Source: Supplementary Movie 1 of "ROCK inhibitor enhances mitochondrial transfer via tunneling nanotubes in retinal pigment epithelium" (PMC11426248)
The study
The authors grow ARPE19 cells, a human retinal pigment epithelial line, and test whether Y-27632, an inhibitor of the kinase ROCK (a regulator of the actin cytoskeleton), affects cell shape, thin intercellular connections called nanotubes, and the exchange of mitochondria between cells.

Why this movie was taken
It is a live view of two labelled populations mixed 1:1 in direct contact. One carries mito-GFP (green, mitochondria); the other carries mito-RFP (red, mitochondria) and is also described as stained with CellTrace Violet (blue), though no blue is obvious in the frames supplied. Fluorescence is overlaid on bright field, which also shows weakly labelled cells. The legend implies Y-27632 treatment but gives no dose or time of addition; the paper generally used 40 µM. Imaging was at 37°C, 5% CO2, with a 40X objective. Single panel, 287 frames; frame interval not stated and no clock visible. Scale bar 100 µm.

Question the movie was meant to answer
How do the cells' shapes, positions and contacts with neighbours change over time, if at all, and does labelled material pass between the two populations?

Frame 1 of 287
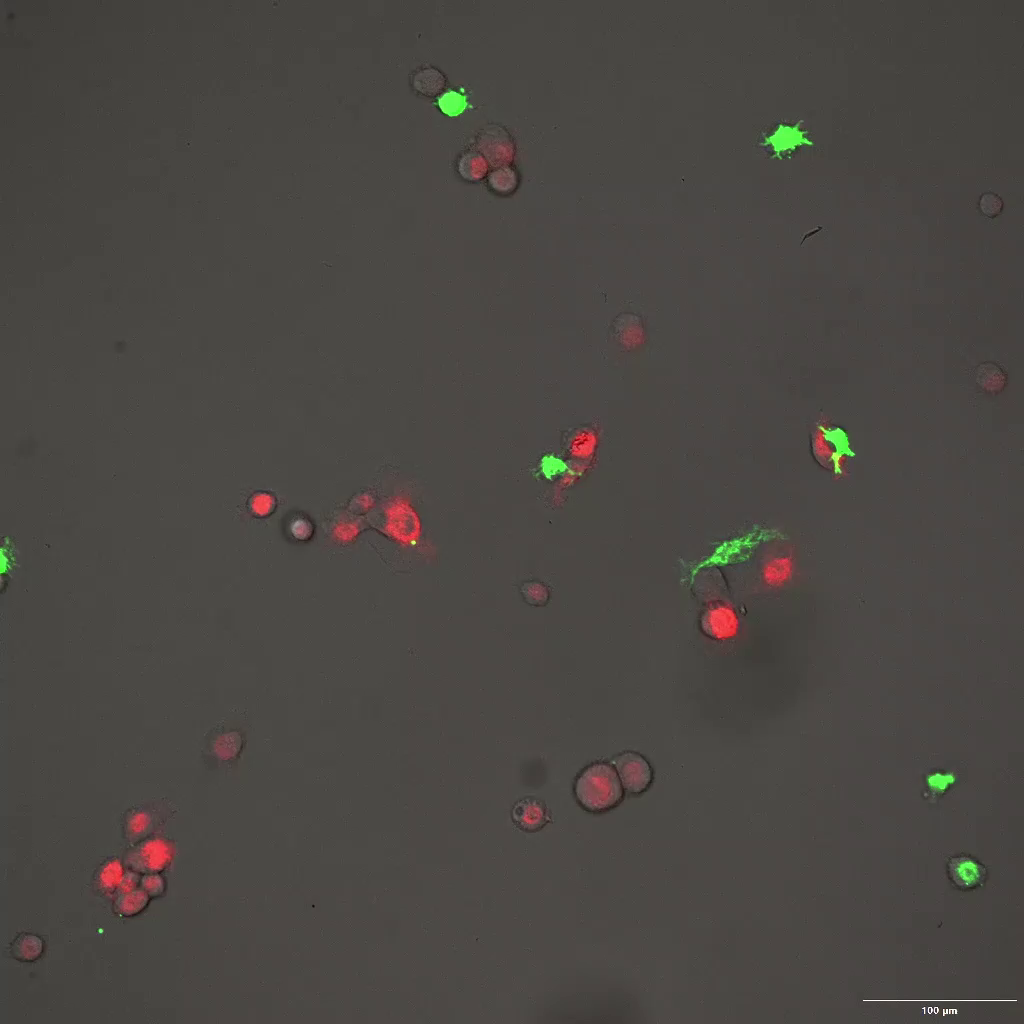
These ARPE19 cells, a line from the retinal pigment epithelium, are at an early, sparse stage of settling. Most are still rounded, about 15–30 µm across, alone or in small clumps, as expected soon after plating, before adhesions and actin protrusions flatten a cell. In the eye this epithelium forms a tight sheet supporting photoreceptors, and its high energy demand makes mitochondria important. ROCK normally promotes myosin II contractility and stabilises actin filaments; in other cells, Y-27632 relaxes that tension and favours long, thin extensions. The experiment asks whether such extensions become nanotubes that carry mitochondria between the mito-GFP and mito-RFP populations.

Spreading has begun unevenly. One mito-GFP cell is already elongated, its mitochondria forming a branched network about 65 µm long beside mito-RFP neighbours, while other mito-GFP cells are compact with short spikes, probably mitochondria entering early protrusions. A few mixed pairs already touch, and in one the two labels overlap; one cell lying over another would look the same, so this is not evidence of transfer. A mito-GFP dot at the edge of a mito-RFP cell could equally be debris, because a similar dot lies on open substrate about 19 µm from the lower-left cluster, outside any cell. With the time of drug addition unknown, these shapes cannot yet be attributed to ROCK inhibition.

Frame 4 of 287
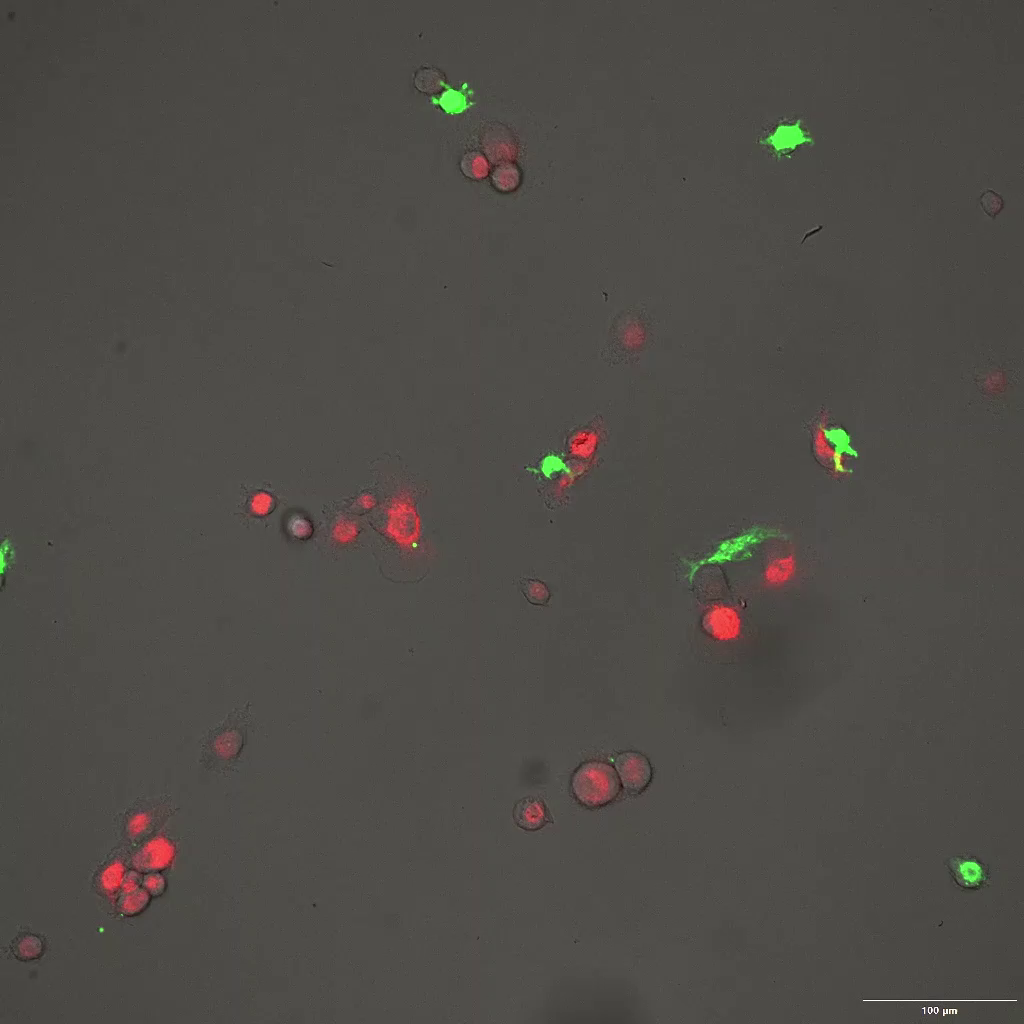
The ARPE19 cells are now actively attaching and spreading, probably as integrins grip the substrate and actin polymerisation pushes the membrane outward. Several mito-RFP cells that were smooth and round have grown thin, ruffled or spiky margins, and a few are becoming pointed. In the central cluster, the largest cell has a broad, thin skirt with its mitochondria still mostly near the cell centre, so the membrane is advancing ahead of most organelles. The large doublet stays round, so spreading remains unsynchronised.

One compact mito-GFP cell or fragment vanished within a single frame, most likely detaching and drifting away. Near the top, a mito-GFP cell has lengthened its spikes, and one reaches its weakly labelled neighbour; this is contact, not demonstrated continuity. The mito-GFP dot beside the central mito-RFP cell stays with it, which suggests attachment but not uptake. No transfer is visible, and ordinary post-plating spreading could explain these shapes without ROCK inhibition.

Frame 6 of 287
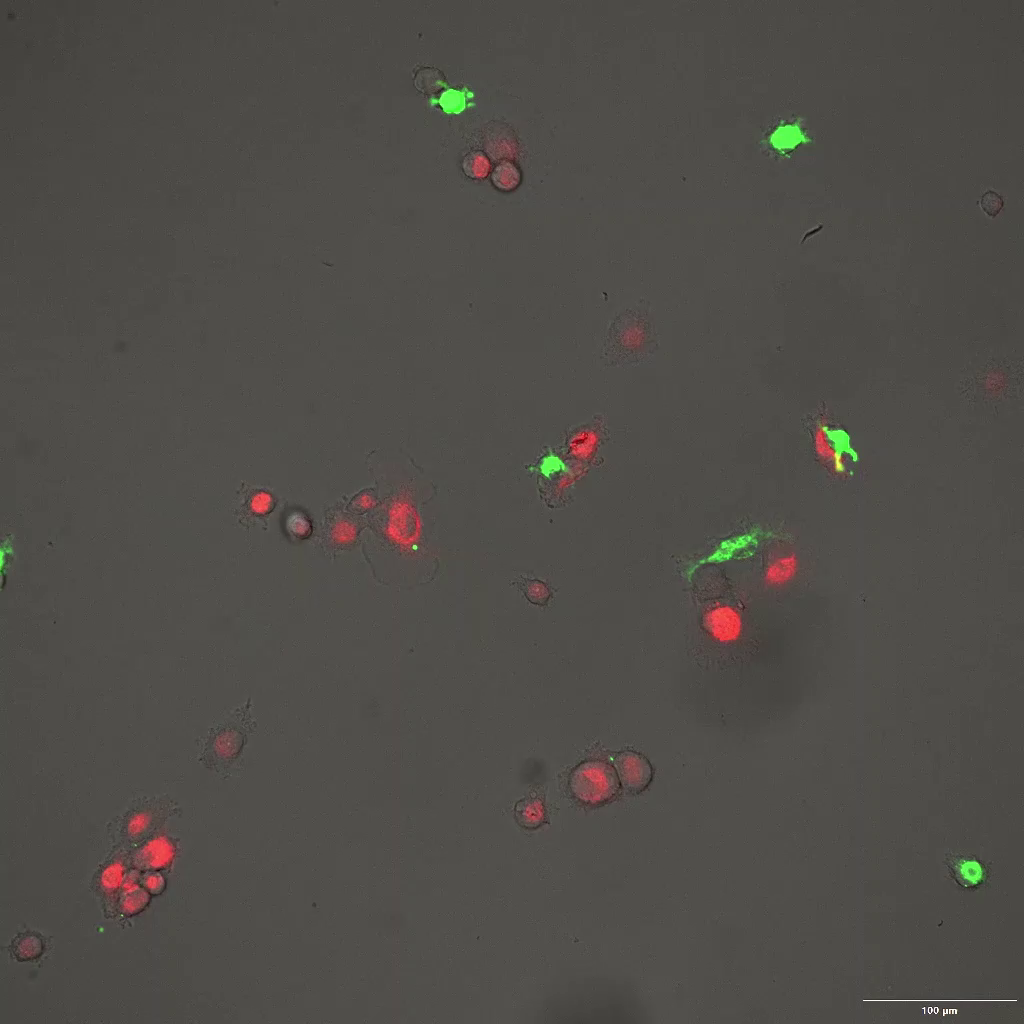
Spreading has reached cells that lagged: the larger cell of the round doublet now pushes out a fine, ragged fringe while its body stays rounded. The bright mito-RFP cell below the elongated mito-GFP cell does the same, and a small lone cell has grown spikes at its ends. These edges are probably actin-driven filopodia and ruffles probing for adhesion sites.

The large central cell is further along, with two broad, thin lobes on opposite sides, suggesting it has no single front yet. Its mitochondria still ring a darker area, probably the nucleus, so organelles continue to lag behind the membrane.

The mito-GFP cells behave differently. The uppermost one's spikes now end in rounded knobs, and the isolated one's are shorter, possibly from retraction or beading; this tempers the earlier impression of steady lengthening. The mito-GFP dots at the central cell and doublet junction stay put, and the overlapping pair remains ambiguous, so transfer is still not shown.

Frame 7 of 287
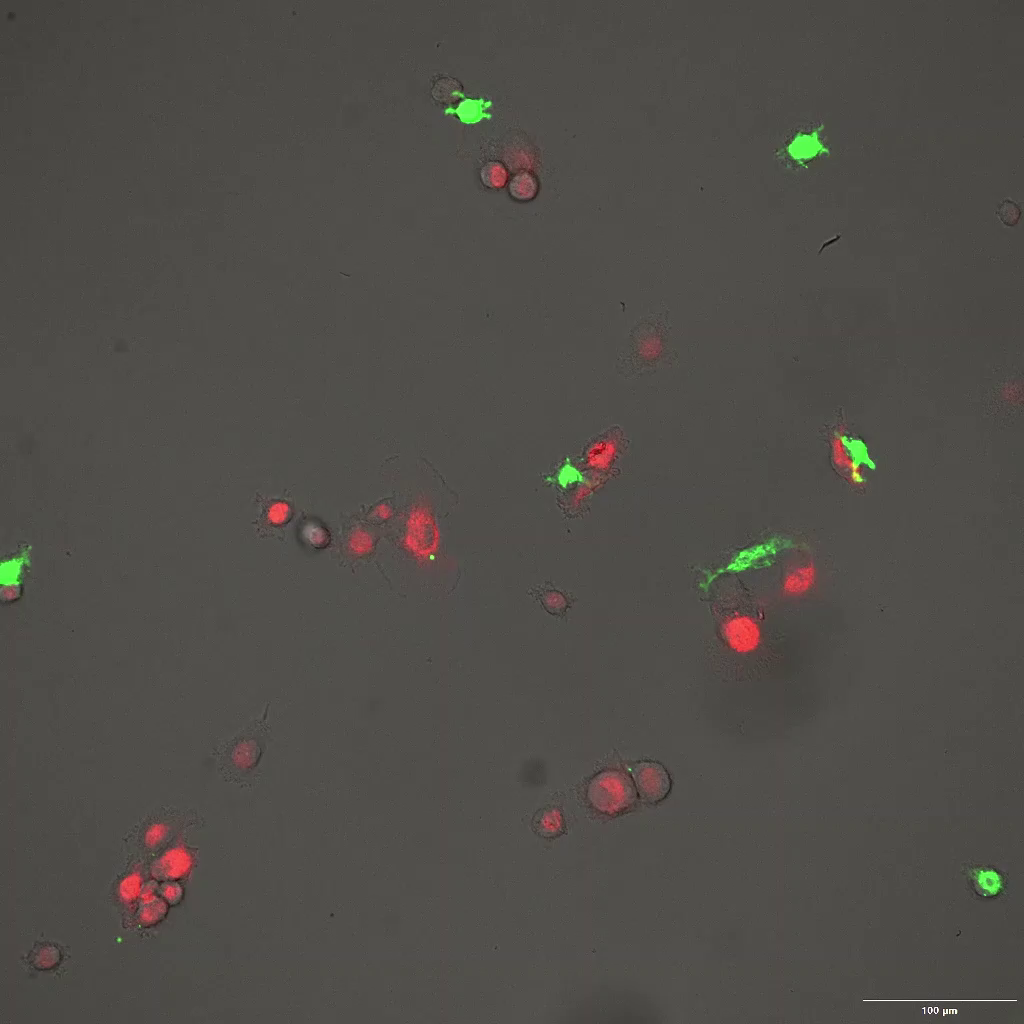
The cells mainly remodel their edges over this interval rather than migrate. The whole field moved together, so this is a stage shift, and it brings into view a mito-GFP cell touching a weakly labelled neighbour at the left margin.

The isolated mito-GFP cell near the top has regrown longer, forked spikes, so the earlier shortening was not lasting collapse; its protrusions probably extend and retract as actin assembles and disassembles. The elongated mito-GFP cell's network now forks at the end away from its mito-RFP neighbour, probably as mitochondria move along microtubules into a branching process. The pale cell beneath it has lost some of its rounded outline, consistent with flattening, and the larger doublet cell has sent a fine spike out beside the junction.

In the overlapping mixed pair, the mito-GFP knobs rearrange within the contact zone, but stacked cells still explain the double signal. The mito-GFP dots at the central cell and doublet hold their places, so transfer remains unshown.

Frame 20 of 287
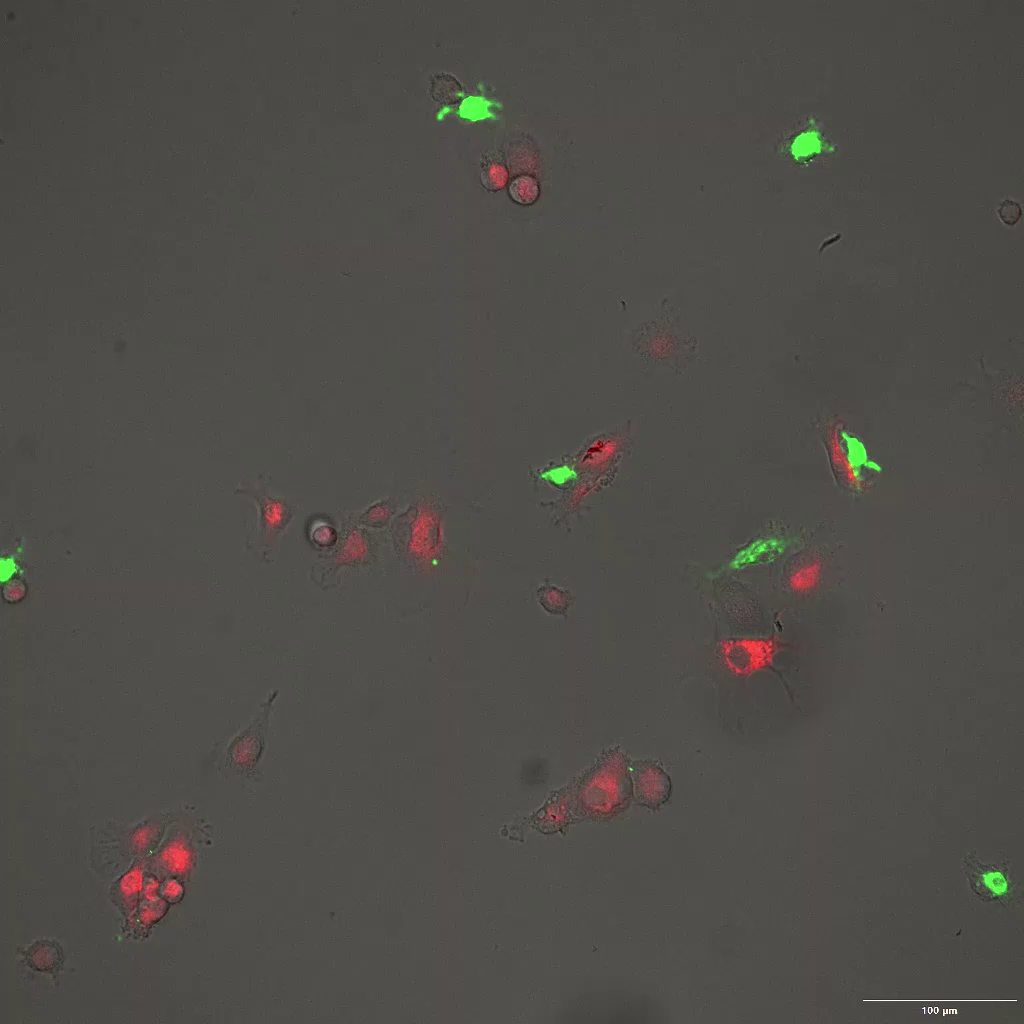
The ARPE19 cells pass from probing with their edges to flattening and taking on polarity. The bright mito-RFP cell beside the elongated mito-GFP cell changes fastest: its round body collapses outward, so its mitochondria resolve into a perinuclear network around a dark nucleus. It forms a straight border with its pale neighbour. The same field with an F-actin stain (the paper's Movie 2) shows its free side first spreading as one broad actin-rich sheet, which then divides into separate processes with concave edges between them. The processes therefore arise partly by tips advancing and partly by membrane between them withdrawing, as expected if adhesion is patchy. They end on open substrate, so they are not nanotubes. Elsewhere, two lone mito-RFP cells become pointed or tailed, and the larger doublet cell flattens to meet the small cell beside it, adding a new contact.

The elongated mito-GFP cell's forked end fades and its network shortens, so mitochondria probably withdrew from that branch, or it left focus. In the overlapping mixed pair, the mito-RFP cell flattens into a crescent and the double signal largely disappears, favouring overlap over transfer. The mito-GFP dots beside the central cell and doublet persist, with no spread into either cell. Flattening fits normal adhesion as well as ROCK inhibition.

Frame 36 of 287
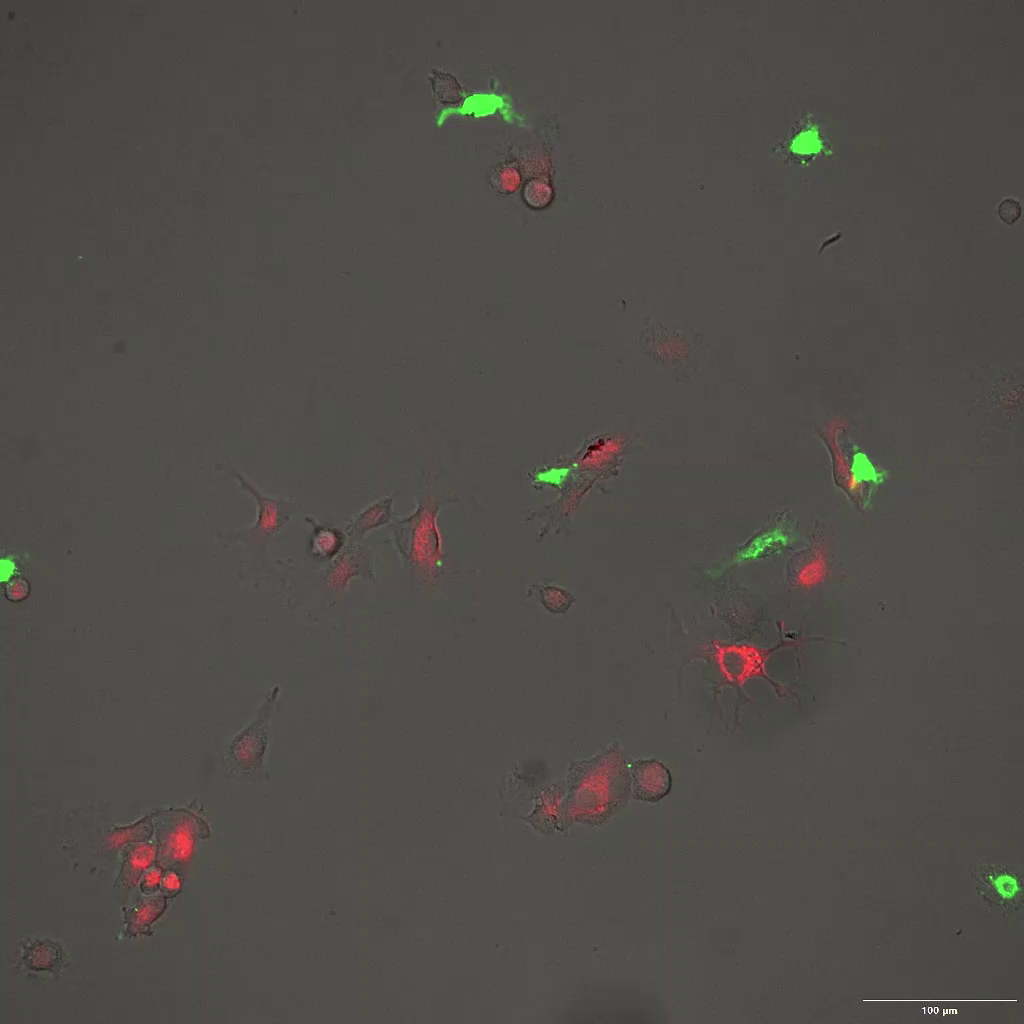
The bright mito-RFP cell completes a shift from flattened to stellate. It first adds processes around its edge, then its body narrows around the nucleus, leaving concave margins between branched arms, one about 55 µm long. Actin and microtubules probably hold the arms out while the membrane between them withdraws. In other cells, ROCK inhibition gives this shape by weakening myosin II contraction, so the drug becomes a more plausible cause, though few neighbours match it. Most mitochondria stay perinuclear, with faint signal entering the arms, which still mostly end on open substrate.

Elsewhere, a lone mito-RFP cell draws out a long process, the top mito-GFP cell arches into two arms, and the lower-left cluster loosens. The rounder doublet cell loses its fringe, so spreading can reverse.

In the overlapping pair, double signal returns where the mito-GFP cell meets the lengthening mito-RFP crescent, so its earlier loss was temporary. A mito-GFP dot also appears where the central mixed pair touch. Either could be overlap or a protrusion tip, so transfer remains unproven.

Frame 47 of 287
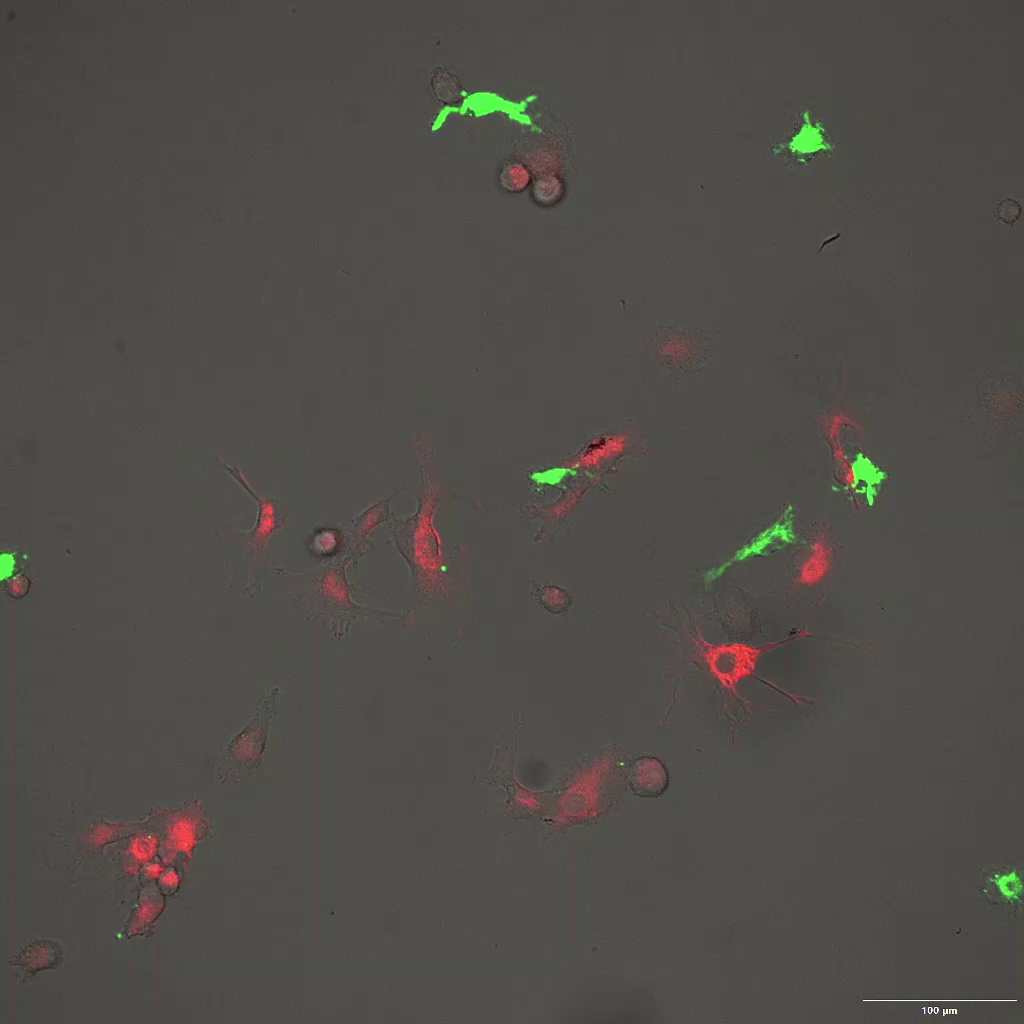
The ARPE19 cells are becoming more arborised: bodies narrow while slender processes extend, and more neighbours now share this form, weakening my remark that few did. The stellate mito-RFP cell replaces its looping right margin with straighter arms, fans out on the other side, where the F-actin view shows broad actin-rich lobes, and carries more mito-RFP signal outward, so mitochondria are probably following microtubules. In the left-central group, one mito-RFP cell becomes joined to the taller cell beside it: their actin-rich sheets come together by about frame 44, and the strip between the bodies then narrows into a thin process. A tether drawn out from an existing contact is one known route to nanotubes, called dislodgement (PMC13237313), but continuity here is untested and both cells carry the same label. A lone cell becomes spindle-like. This fits reduced ROCK-driven contraction, but untreated migrating cells can taper similarly.

The elongated mito-GFP cell pulls into a wedge with a narrow tail, and the top mito-GFP cell lengthens and forks its arm toward the mito-RFP trio. Several cells stay round, so the response remains uneven.

The overlapping pair's double signal shrinks, again favouring overlap. The mito-GFP spot where the central mixed pair touch persists and now looks partly double-labelled, making it worth following, though overlap explains it too. The other mito-GFP dots stay on cell edges or substrate; transfer remains unproven.

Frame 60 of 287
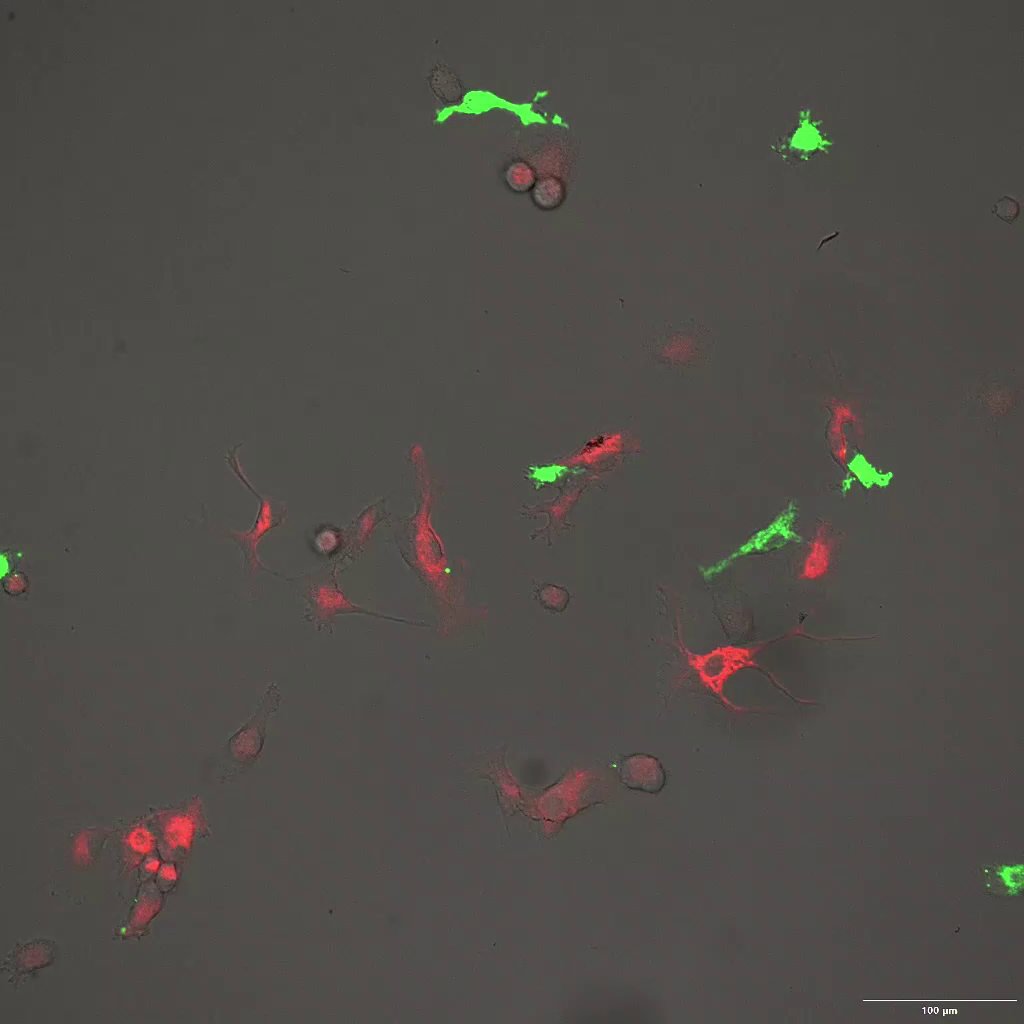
The ARPE19 cells are consolidating polarity: fine protrusions give way to fewer, longer arms. The stellate mito-RFP cell sharpens its remaining arms into smooth curves, one reaching about 75 µm, although on its opposite side broad actin-rich lobes persist. Its perinuclear mitochondria stretch into the arm bases, probably along microtubules stabilising the surviving arms, as weak myosin II tension might allow.

A mito-RFP cell picks up labelled material from outside. The mito-GFP dot that had lain on bare substrate beside the lower-left cluster is reached by the advancing, actin-rich tip of the lowest cell at about frame 56, and by frame 60 it sits on that tip and has been drawn a few micrometres toward the body. This is capture of a cell-free particle, needing no nanotube; whether it is on the surface or engulfed cannot be told.

Other contacts change. The top mito-GFP cell extends its mitochondria-bearing arm to the margin of the spread cell in the mito-RFP trio, making a new mixed contact. In the lower-left cluster, a mito-RFP cell pulls away and its bridge thins to a faint strand. The flattened doublet cell withdraws, while the mito-GFP dot stays beside its rounder partner. In the overlapping mixed pair, the mito-GFP cell compacts and shifts away, and the double signal nearly vanishes without leaving obvious label, strengthening the overlap reading. Transfer between living cells remains unshown.

